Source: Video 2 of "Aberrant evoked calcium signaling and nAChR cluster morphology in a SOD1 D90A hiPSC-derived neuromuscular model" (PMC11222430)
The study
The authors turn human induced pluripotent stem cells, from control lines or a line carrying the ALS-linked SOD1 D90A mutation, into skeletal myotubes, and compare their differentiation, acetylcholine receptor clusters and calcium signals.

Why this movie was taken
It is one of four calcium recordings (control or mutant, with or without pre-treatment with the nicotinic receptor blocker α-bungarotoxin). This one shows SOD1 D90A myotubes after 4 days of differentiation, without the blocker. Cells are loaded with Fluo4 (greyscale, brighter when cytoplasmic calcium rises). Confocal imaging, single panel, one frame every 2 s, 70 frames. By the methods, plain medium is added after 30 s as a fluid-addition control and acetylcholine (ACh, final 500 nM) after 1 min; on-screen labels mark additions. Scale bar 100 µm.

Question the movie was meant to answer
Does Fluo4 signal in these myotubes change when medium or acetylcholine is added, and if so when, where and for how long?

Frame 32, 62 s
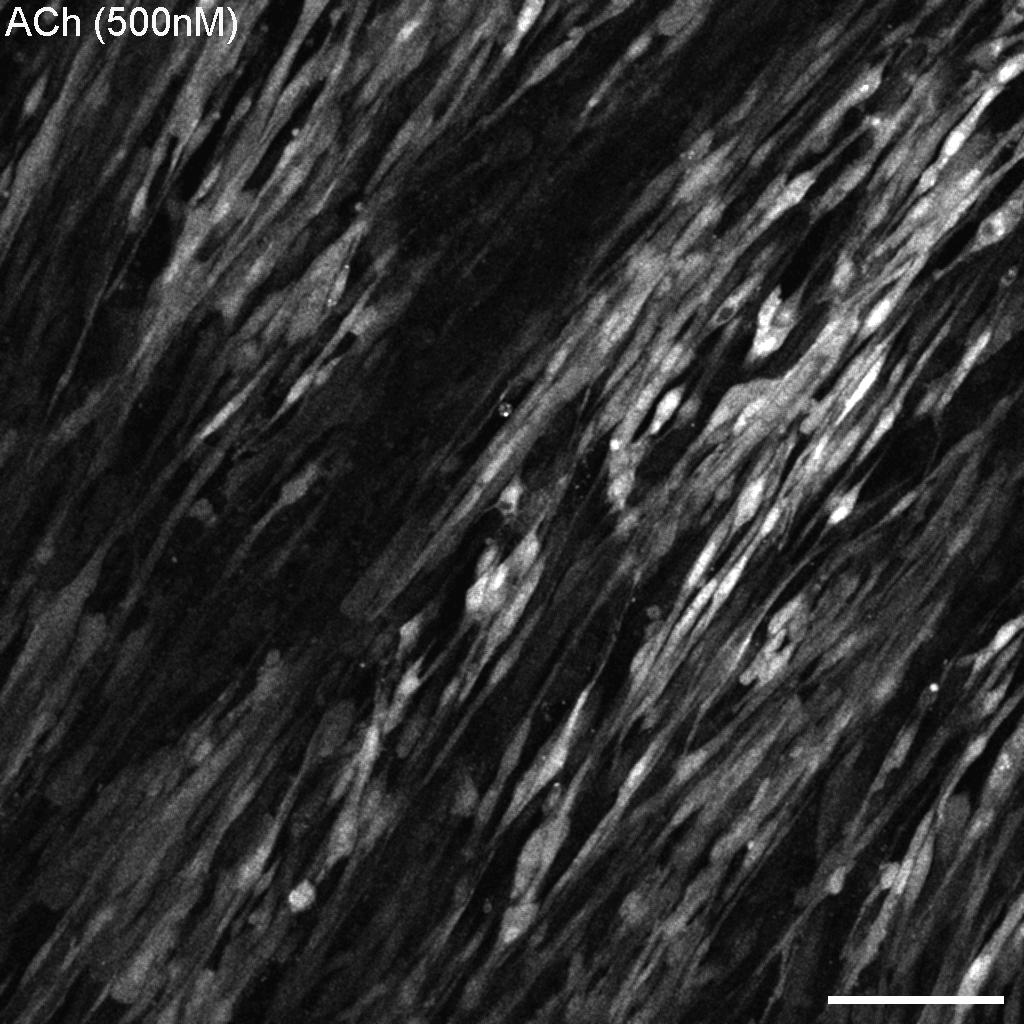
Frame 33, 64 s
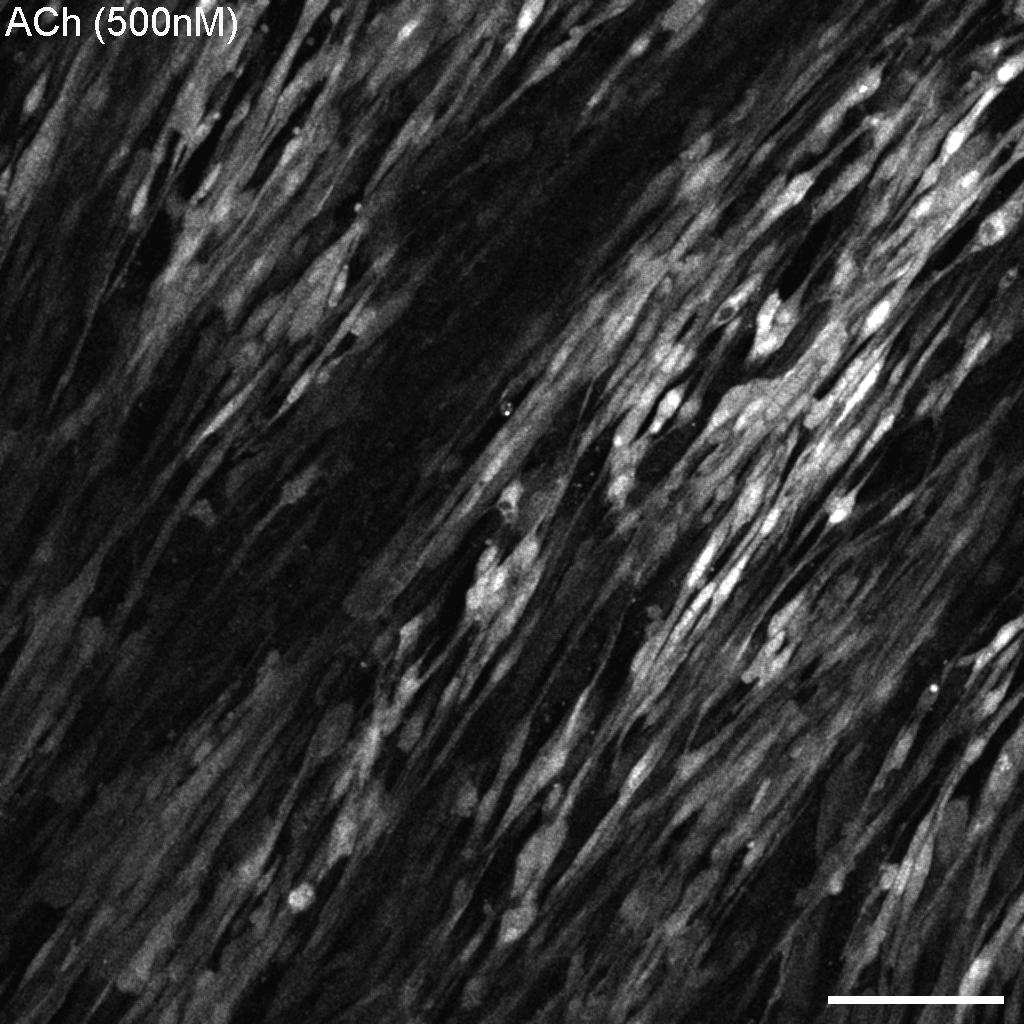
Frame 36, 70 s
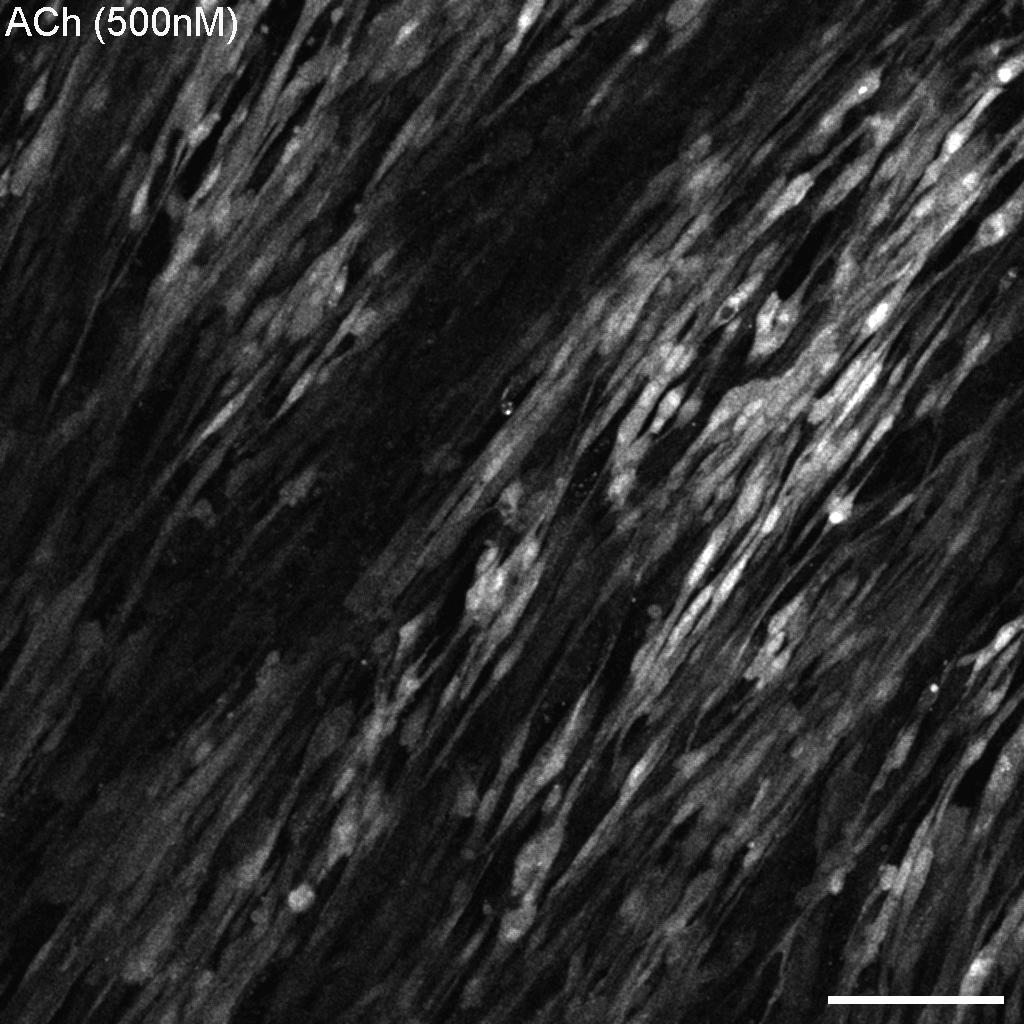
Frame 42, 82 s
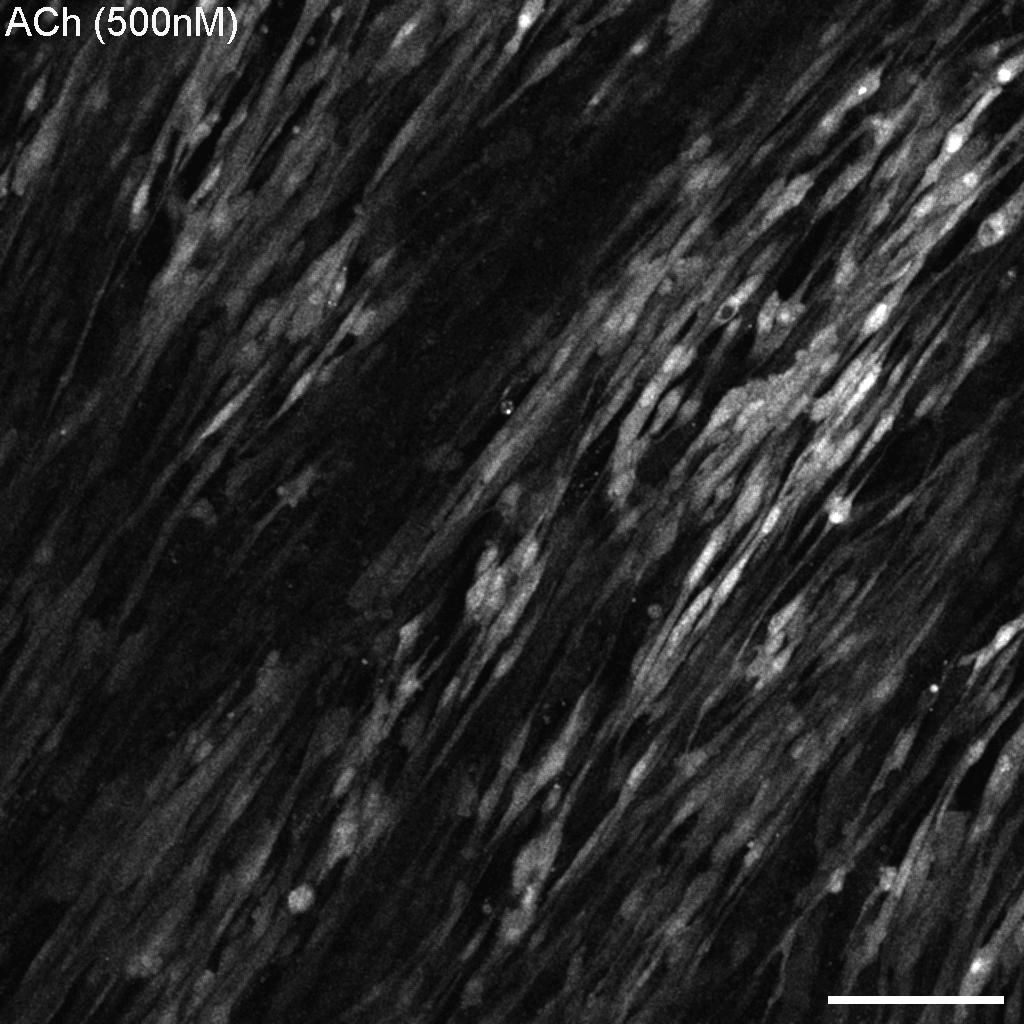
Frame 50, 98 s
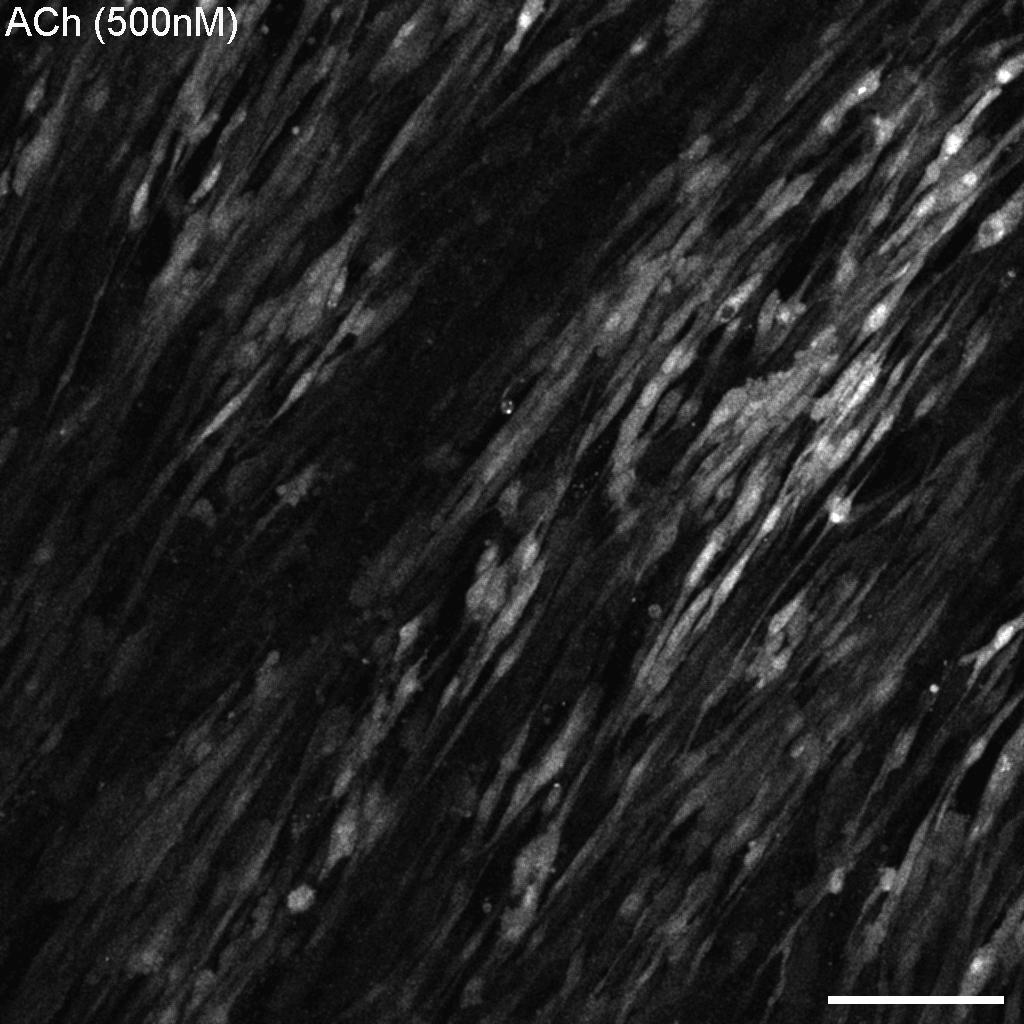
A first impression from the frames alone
One spindle cell condenses into a compact, very bright, lobed body after ACh and does not recover. Before ACh this position holds only a dim, narrow spindle. At 62-66 s the cell is bright and still short-spindle shaped with a tail. By 70-74 s it is a compact, near-saturated body, and from about 78-82 s it shows two or more lobes and thin strands leading away along the fibre axis, like retraction fibres. It stays among the brightest objects to 138 s while its neighbours fade, and the notes do not describe it. A shape collapse within about 10 s with calcium that does not clear suggests local hypercontraction or calcium overload with detachment. Rounding alone could also concentrate the dye and exaggerate the calcium reading.

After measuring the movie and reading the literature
One muscle cell collapses as acetylcholine arrives
As acetylcholine arrived, one of 32 measured slender muscle cells in this movie clearly collapsed into a bright lobed body within about two seconds and did not re-extend, most simply by strong contraction (not tested), while its calcium signal partly fell again.

What cannot be shown comes first: these files contain no contraction blocker, viability dye, depth information or wash-out, so the cause of the event is inferred. A count also went against my first draft. Of 32 elongated objects measured in this movie, the median length after acetylcholine is 0.94 of that before. The singled-out cell is the most shortened, at 0.56, and by eye the only clear collapse.

That cell is real. Up to 60 s it is a thin spindle about 40 µm long and 6 µm wide; at 62 s it is a stout body about 25 by 13 µm, already with two lobes and strands. One end pulls in by about 14 µm in one 2-s interval while the other stays put, and slow shortening continues to the end. The first reader placed the collapse about 10 s too late.

The layer moves at the same moment: 10 of 14 bright specks shift by more than 3 px, against 0 of 14 across the medium addition. One fixed bead keeps its position, which argues against a stage jump, but its contrast drops 12%, so a small focus change remains possible. A single plane also cannot exclude that the upper lobe includes a faint neighbour.

Calcium is not stuck. Summed fluorescence falls by almost half from its peak. It falls more slowly than most of the field: 48% of the rise remains against a median of 25%, or 73% against 60% from a time with little saturation. Thickening and display saturation exaggerate its brightness.

The event does not clearly repeat. In the three companion movies, 5 of 52 elongated objects pass the shortening cut after acetylcholine and 4 of 52 after medium, so there is no excess. A control, toxin-treated cell looks similarly bright, lobed and tailed but barely shortens. With one clear cell, nothing can be said about the mutation or the toxin.

The paper plots averaged fluorescence, and no passage found describes this cell; Supplementary Figure S1 could not be displayed. The paper suggests that myotubes at day 8 contract powerfully and detach, and the nearest paper opened, PMC4672046, reports detachment of twitching human myotubes. Left as new is only the live timing of one cell.

The best reading is strong contraction of a poorly anchored cell that had not relaxed by 138 s. A changed optical section and calcium injury remain open. Its main use is as a caution: where cells move or thicken, fixed-region calcium traces mix shape with calcium.

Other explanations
1. Focal-plane or tilt change, and/or a dim neighbour lighting up as the upper lobe. For: single plane; bead contrast down 12% at the step; layer moves; faint halo beside the spindle before ACh. Against: bead stays put and sharp; one end retracts along the old axis and creeps for over 70 s; 28 of 32 objects do not shorten to <=0.7, so a field-wide focus step is not enough. About 20% as sole cause; more likely as a contributor to the lobed look.
2. Injury: hypercontraction with calcium overload, partial detachment or early death. For: it is the most shortened of 32 objects, does not re-extend, and decays slower than 93-97% of field boxes. Against: signal falls steadily and strands remain; the lobes could be blebs, which I cannot exclude. No viability test. About 13%.
3. Floating cell or debris settling: continuity with the spindle and its strands argues against it. About 2%.
4. Mutation-specific effect: cannot be judged from one cell in one field per condition.

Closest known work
Nearest: PMC4672046 (opened): human pluripotent-cell myotubes contract spontaneously, tend to detach through twitching and may degenerate. Same: contraction linked to loss of attachment. What is left as new: a single-cell, ACh-timed collapse within 2 s, seen in 1 cell, without proof of contraction or detachment.
PMC11222430 (source, opened): proposes contraction and detachment from debris at d8; not live and not tied to ACh here.
PMC11047953 (opened): iPSC muscle retracts from the surface over weeks.
PMC7712960 (opened): electrically evoked contraction of iPSC myotubes.
PMC13264364 (opened): cholinergic calcium imaging in human muscle cells; no collapse in passages read.
PMC5760720, PMC3534077 (abstracts only): evoked calcium and contraction in muscle cultures.

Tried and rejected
Against my reading: length count shows no general shortening (median 0.94 of 32) and no excess over medium in the other movies (5 against 4 of 52). 'Other cells also shorten or crumple', from unblinded crops, is withdrawn as a general statement. Bead contrast falls 12% at the ACh step. Video 3 cell as a replicate: rejected, fitted axis 57-60 px just before and 52-61 after. Video 1: unstable even before ACh (flow 2.0 px across medium, 8.0 across ACh; large focus/field changes), so weak evidence. Video 4 candidates: outlines too dim before ACh. Puncta count as a focus test: rejected, rises with calcium texture; the bead in that call was mislocated. One script gave no output and was rerun lighter. The length measure is noisy: neighbours lighting up can shorten or lengthen it.

